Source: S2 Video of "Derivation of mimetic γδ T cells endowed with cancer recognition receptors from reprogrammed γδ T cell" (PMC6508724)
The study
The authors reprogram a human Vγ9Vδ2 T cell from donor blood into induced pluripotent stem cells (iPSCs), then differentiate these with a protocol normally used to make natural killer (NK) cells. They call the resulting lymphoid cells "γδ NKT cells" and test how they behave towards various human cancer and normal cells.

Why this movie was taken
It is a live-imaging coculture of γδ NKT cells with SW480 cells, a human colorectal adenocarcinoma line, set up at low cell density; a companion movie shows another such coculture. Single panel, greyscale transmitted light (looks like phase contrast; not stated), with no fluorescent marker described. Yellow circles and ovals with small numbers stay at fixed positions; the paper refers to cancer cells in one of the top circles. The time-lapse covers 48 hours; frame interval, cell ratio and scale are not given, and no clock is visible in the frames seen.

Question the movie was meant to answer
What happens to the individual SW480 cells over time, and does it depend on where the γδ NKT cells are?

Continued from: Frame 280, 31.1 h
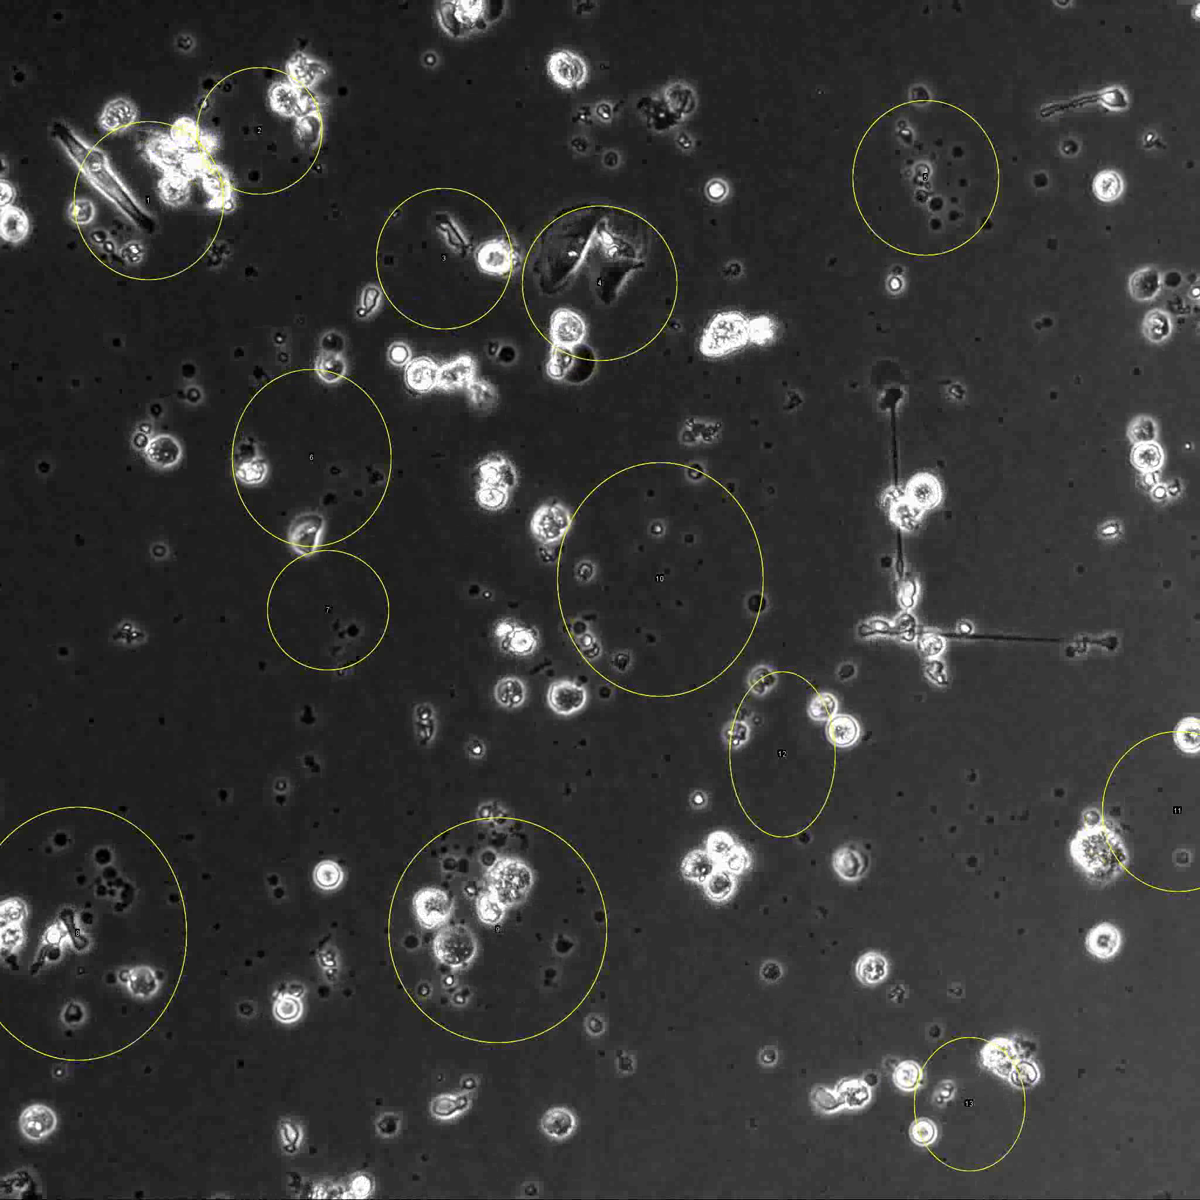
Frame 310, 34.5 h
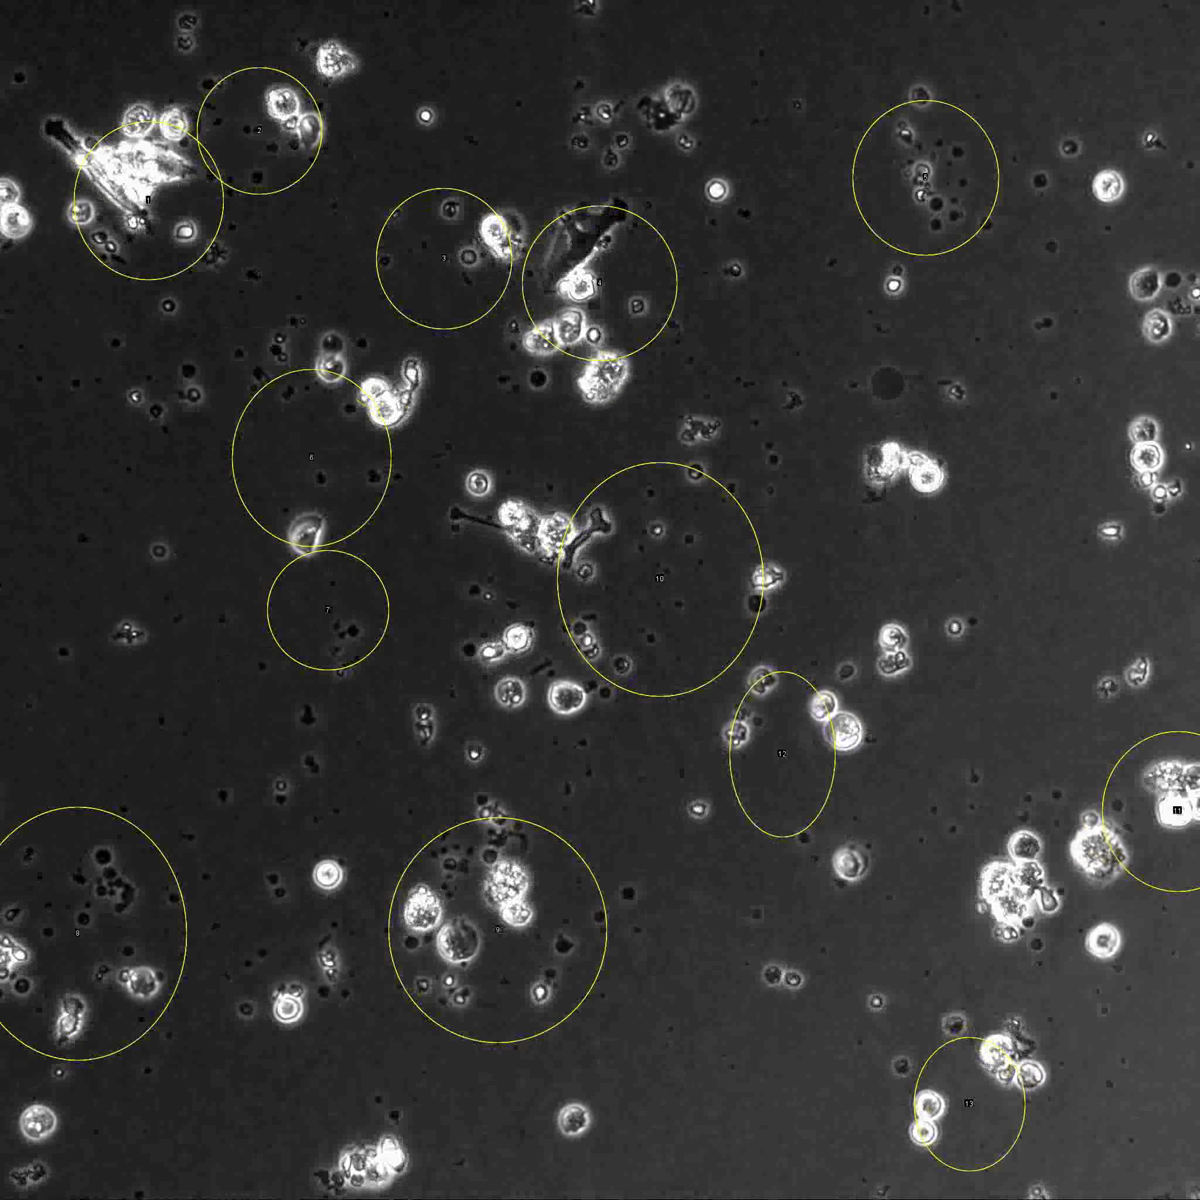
Lymphoid pressure removes another carcinoma cell from island 4, leaving one obvious attached cell. The two flat cells share a border until 32.8 h; by 33.4 h a rounded bright cell lies where the narrower one had been, with an elongated process at the upper margin. This supports weakening adhesion, probably followed by rounding after a lethal hit, although the bright cell could be a lymphocyte. By 34.5 h a bright body touches the survivor's lower end.

Elsewhere, lymphoid cells probably collect loosened cells. A clump from below island 3 crosses island 6 by 32.8 h, as round cells near its left edge disappear, then moves to the upper margin. The group between islands 9 and 12 travels to island 13 by 33.4 h and returns enlarged toward island 11 by 34.5 h. That reversal argues against flow and favours active hauling.

Island 1's spindle-shaped cell persists, but the bright clump now spreads against it, partly hiding its fate.

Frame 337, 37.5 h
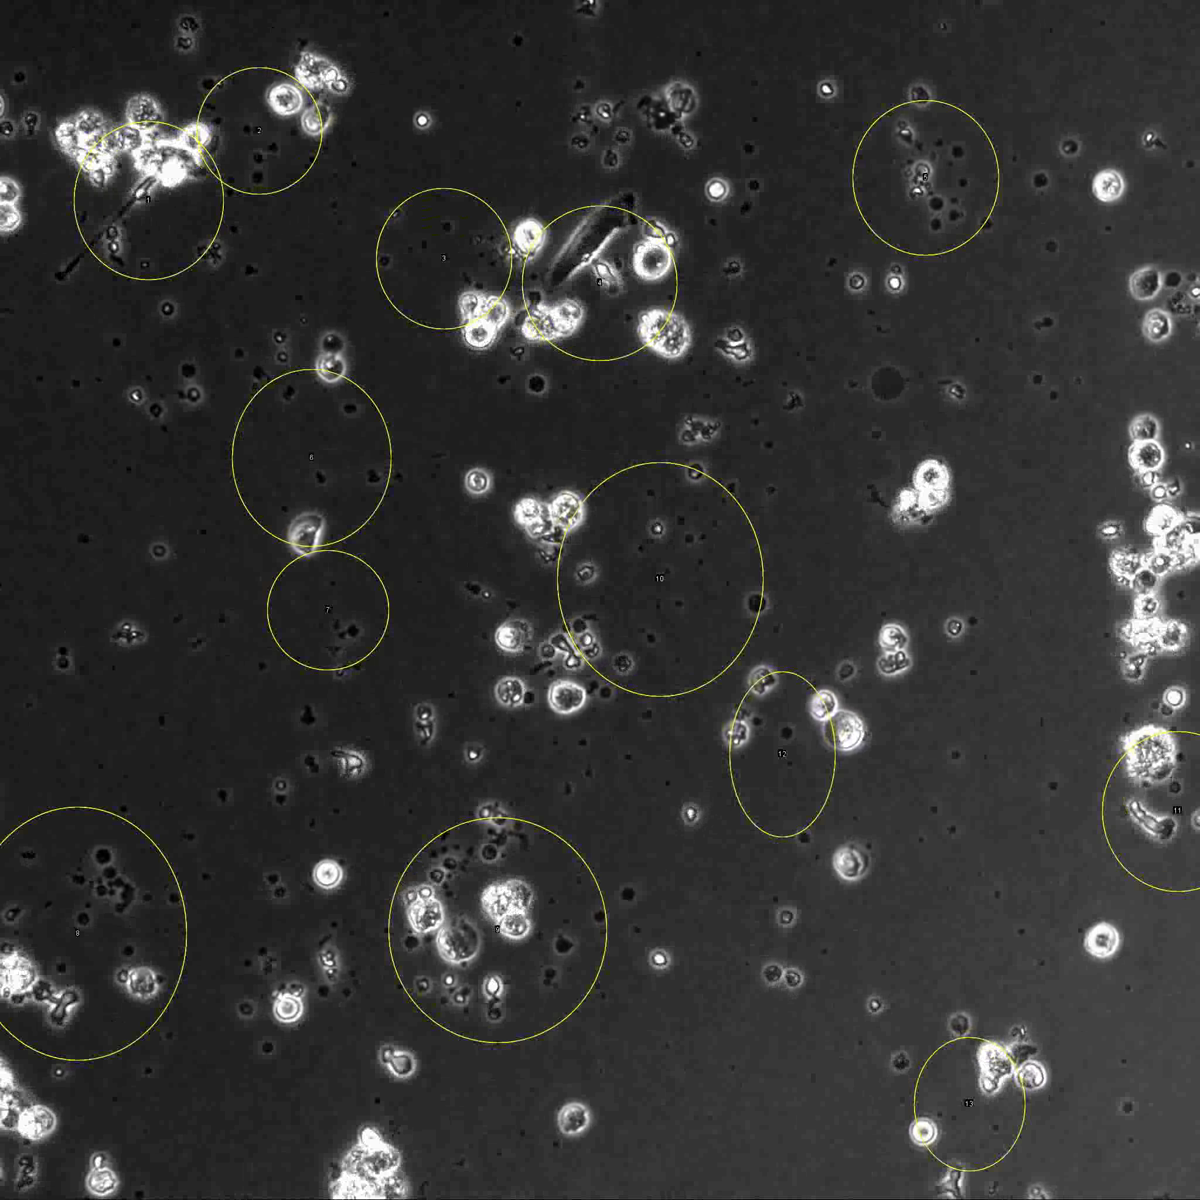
Lymphoid cells continue to gather and pull apart loosened cells, and island 1's spindle-shaped carcinoma cell now gives way. It shortens from about 35.2 h under the bright clump, a long, thin form attaches at its base by 36.1 h, and by 37.2 h it is a small, round, granular body drawn to the upper edge. That fits loss of adhesion under attack, though its death is not shown. A second, broader spread cell, probably carcinoma too, points out of the clump toward island 2 and still lies there at 37.4 h, partly covered by bright cells.

The two clumps beside island 11 join by 34.9 h, stretch into a chain and separate by 36.1 h; an elongated cell bridges them at 36.3 h and they part again by 36.5 h. The chain then moves away by 37.2 h while nearby round cells stay put, fitting contractile towing.

Beside island 10, a long form leaves its clump and stands free at 36.5 h with a foot at each end, strengthening the case for whole stretched lymphocytes.

Island 4's survivor stays flat despite an elongated cell at its side and more clumps gathering around it, so it resists or has not yet been lethally hit.

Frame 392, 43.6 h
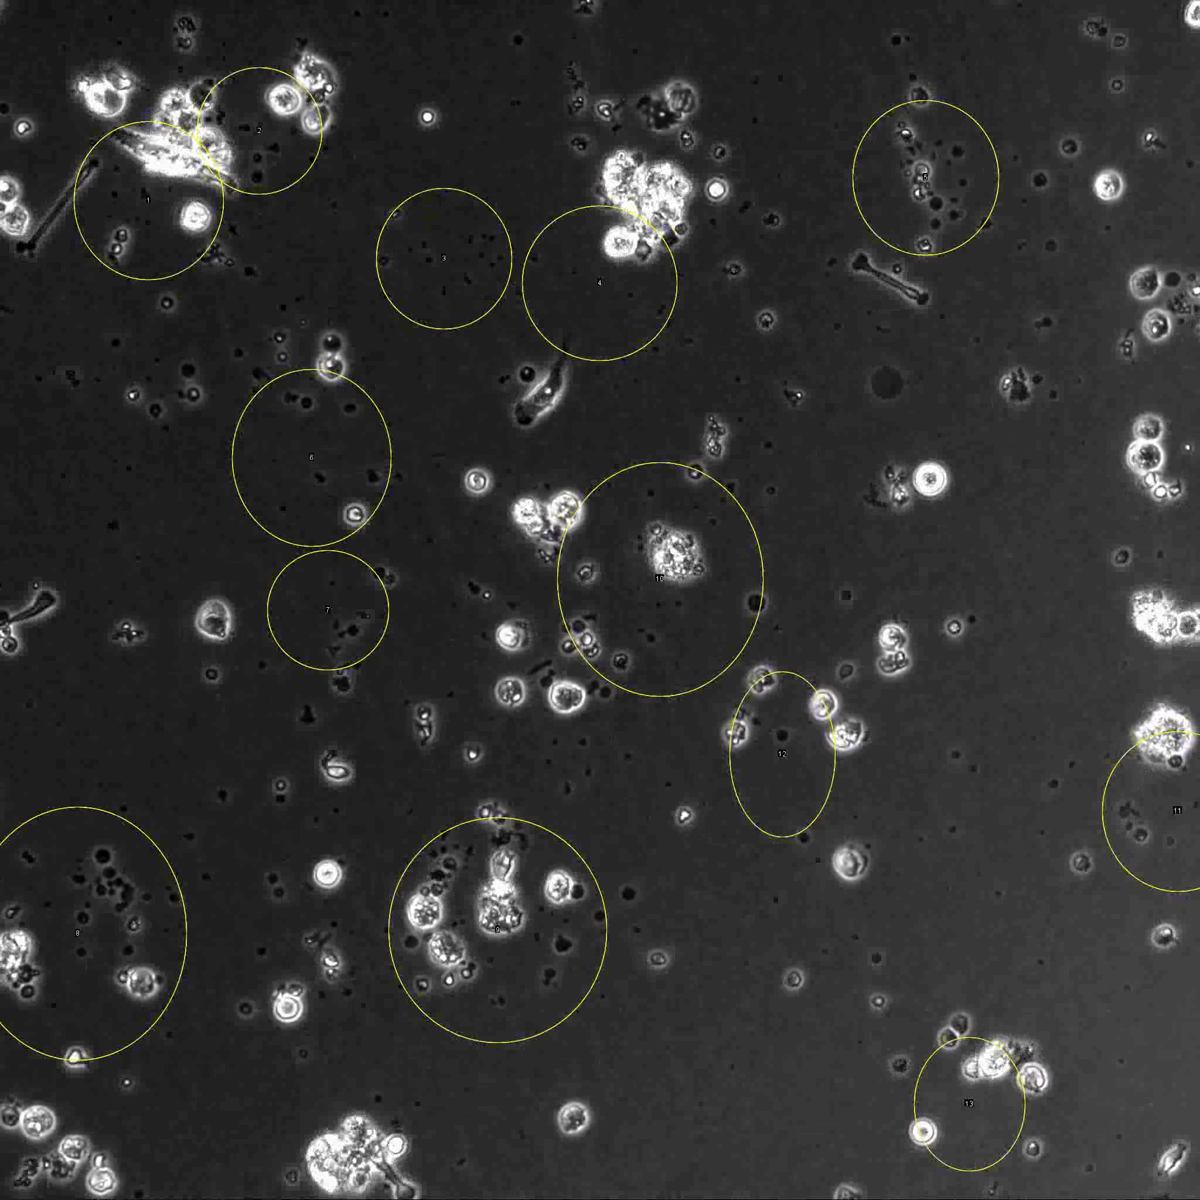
Lymphoid cells now clear island 4, the last refuge, but its final carcinoma cell seems to be displaced rather than destroyed. Bright clumps and stretched cells converge on it; its outline is ragged by 38.1 h, and by 39.5 h it is a narrow, curved strip holding a bright granule. At 39.9 h a stretched body lies at the lower edge beside the clump, and by 40.1 h a spindle-shaped cell, far broader than a stretched lymphocyte and with a similar granule, lies just below the island. It is therefore probably the survivor, dragged or crawling off. From about 41 to 43.2 h a thin strand links it to the clump above; by 43.4 h the strand has gone, the bright cells are at the upper margin and the island is bare, yet the spindle stays attached. Island 1 may also still hide a narrow spread cell under its clump.

Island 6 gives the best towing evidence yet: its crescent-shaped cell stays put until a long form attaches at 42.5 h, and by 43.0 h a similar cell lies three to four diameters away along that line. A granular clump passes island 7 at 40.5 h and reaches island 10 by 43 h past stationary cells, again against flow.

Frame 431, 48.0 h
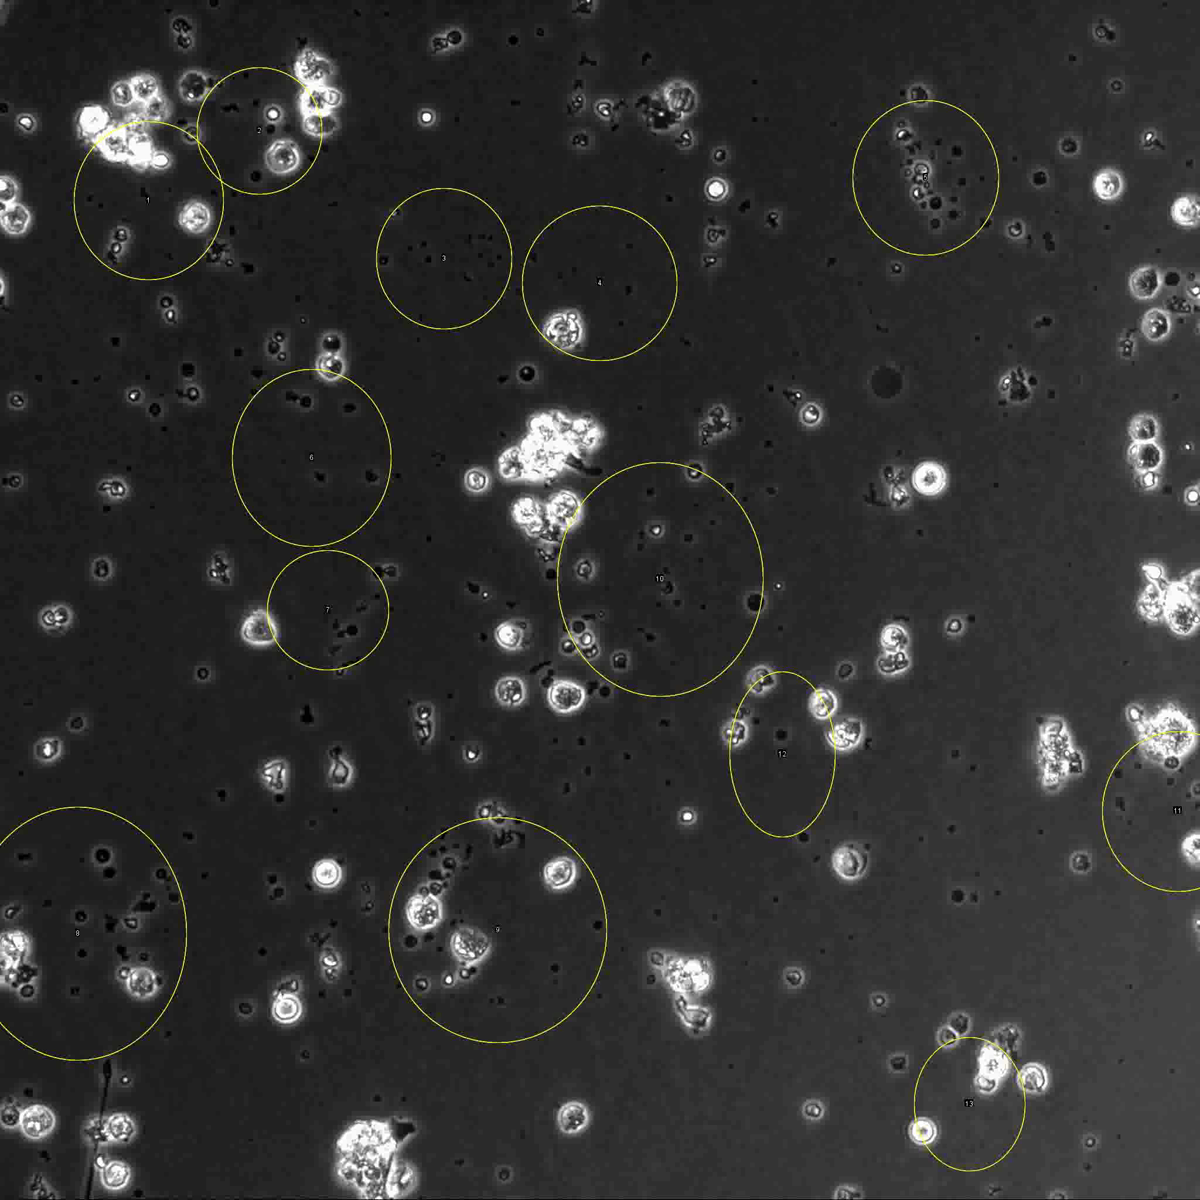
By 48 h no obviously spread carcinoma cell remains in the numbered islands, and lymphoid cells are still moving the loosened remains. The clump at island 4 swings across the site behind a short, footed process that reaches ahead of it at 44.8 h, while another process behind it lengthens until 45.9 h. The hind process was therefore probably a trailing anchor and the front one the pulling arm, so such strands need not all point in the towing direction. By 46.5 h the clump has reversed to the spindle-shaped cell, which had stayed put and attached. The spindle is then shifted and bent along the clump, still visible with its granule at 47.7 h; at 48.0 h only a dark end shows. This probable carcinoma survivor may therefore still be alive.

In island 9, the central clump joins its neighbours by 44.1 h, stretches into a chain and pulls free by 45.2 h; it has left the circle by 47.9 h, while three round cells keep their places, again against flow.

Overall, losses usually followed lymphoid contact, often after delay, despite continuing mitosis. This supports contact killing, but without a death marker or tumour-only control, detachment is firmer than death.

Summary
The assay pits motile, probably γδ NKT, lymphocytes against sparse, adherent SW480 islands. In general, such lymphocytes recognise targets on contact and kill with perforin and granzymes; here only the consequences are visible. Tumour cells in islands 1, 5, 7, 9 and 10 collapse one at a time by about 4 h, then much of island 8 by 5.9 h, leaving scattered fragments that suggest apoptosis. At 12.2 h, sites 5 and 7 hold no spread cells, while islands 1, 3, 4, 6 and 11 and one cell of island 8 still do. Island 8 is cleared at 16.2 h, island 6 at 18 h, islands 11 and 3 at 21 h. Many tumour cells divide meanwhile: in islands 1, 2 and 11 and between islands 9 and 10 within about 10 h, and in island 4 at 13.2, 17.7 and 19.2 h, the last apparently into three. Island 4 holds out longest, losing cells one by one from 22.9 h; its last cell leaves the site around 40 h. Later, elongated cells with long processes gather, drag and scatter loosened clumps. By 48 h no clearly spread tumour cell remains in the numbered islands, though a probable survivor lies among the cells below island 4 until at least 47.7 h.

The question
Mostly answered for attachment, only partly for cause. Spread SW480 cells stay attached for very different times, and many divide, before rounding, becoming granular or detaching. Collapse is abrupt, usually between two successive images, and takes single cells. Several losses began at a contacted place: island 5 by 1.8 h, the contacted corner of island 8 at 5.0 h, the last cell of island 8 at 16.2 h, island 11 within about 20 minutes of a touch at 19.1 h, and the lower margin of island 4 at 22.9 h. That suggests a dependence on contact, with delays from minutes to hours. However, islands 3, 4 and 6 survived early contacts. Without lineage labels, a death marker or a tumour-only control, neither proximity as the cause nor death of every detached cell is established.

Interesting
1. Elongated cells apparently haul loosened cells while neighbours stay put. In island 3 at 22.4 h and island 6 at 43 h, a footed thread lies under or on a cell before that cell moves along its line. This could be clearance or merely adhesion during migration. I am fairly confident of active transport, less so that the pullers are lymphocytes. Label the two populations differently, then inhibit myosin II.

2. Island 4 divides repeatedly and outlasts its neighbours. It may carry less activating ligand, or simply have received too few hits close together; in other work, sublethal T cell hits on solid-tumour cells decay and must add up [PMC8410835]. Division is clear; resistance is a guess. Track contacts per cell with a caspase reporter, then compare NKG2D ligands and butyrophilins in survivors.

3. Small bodies between the islands stop moving. At 0 h only about one in ten stays in place over some 45 minutes; at 12.2 h about two in three do. Effectors may die, become exhausted or join clumps, and tumour fragments add to the count. The change is clear, its cause uncertain. Use labelled lymphocytes with a viability dye, cultured with and without SW480 cells.

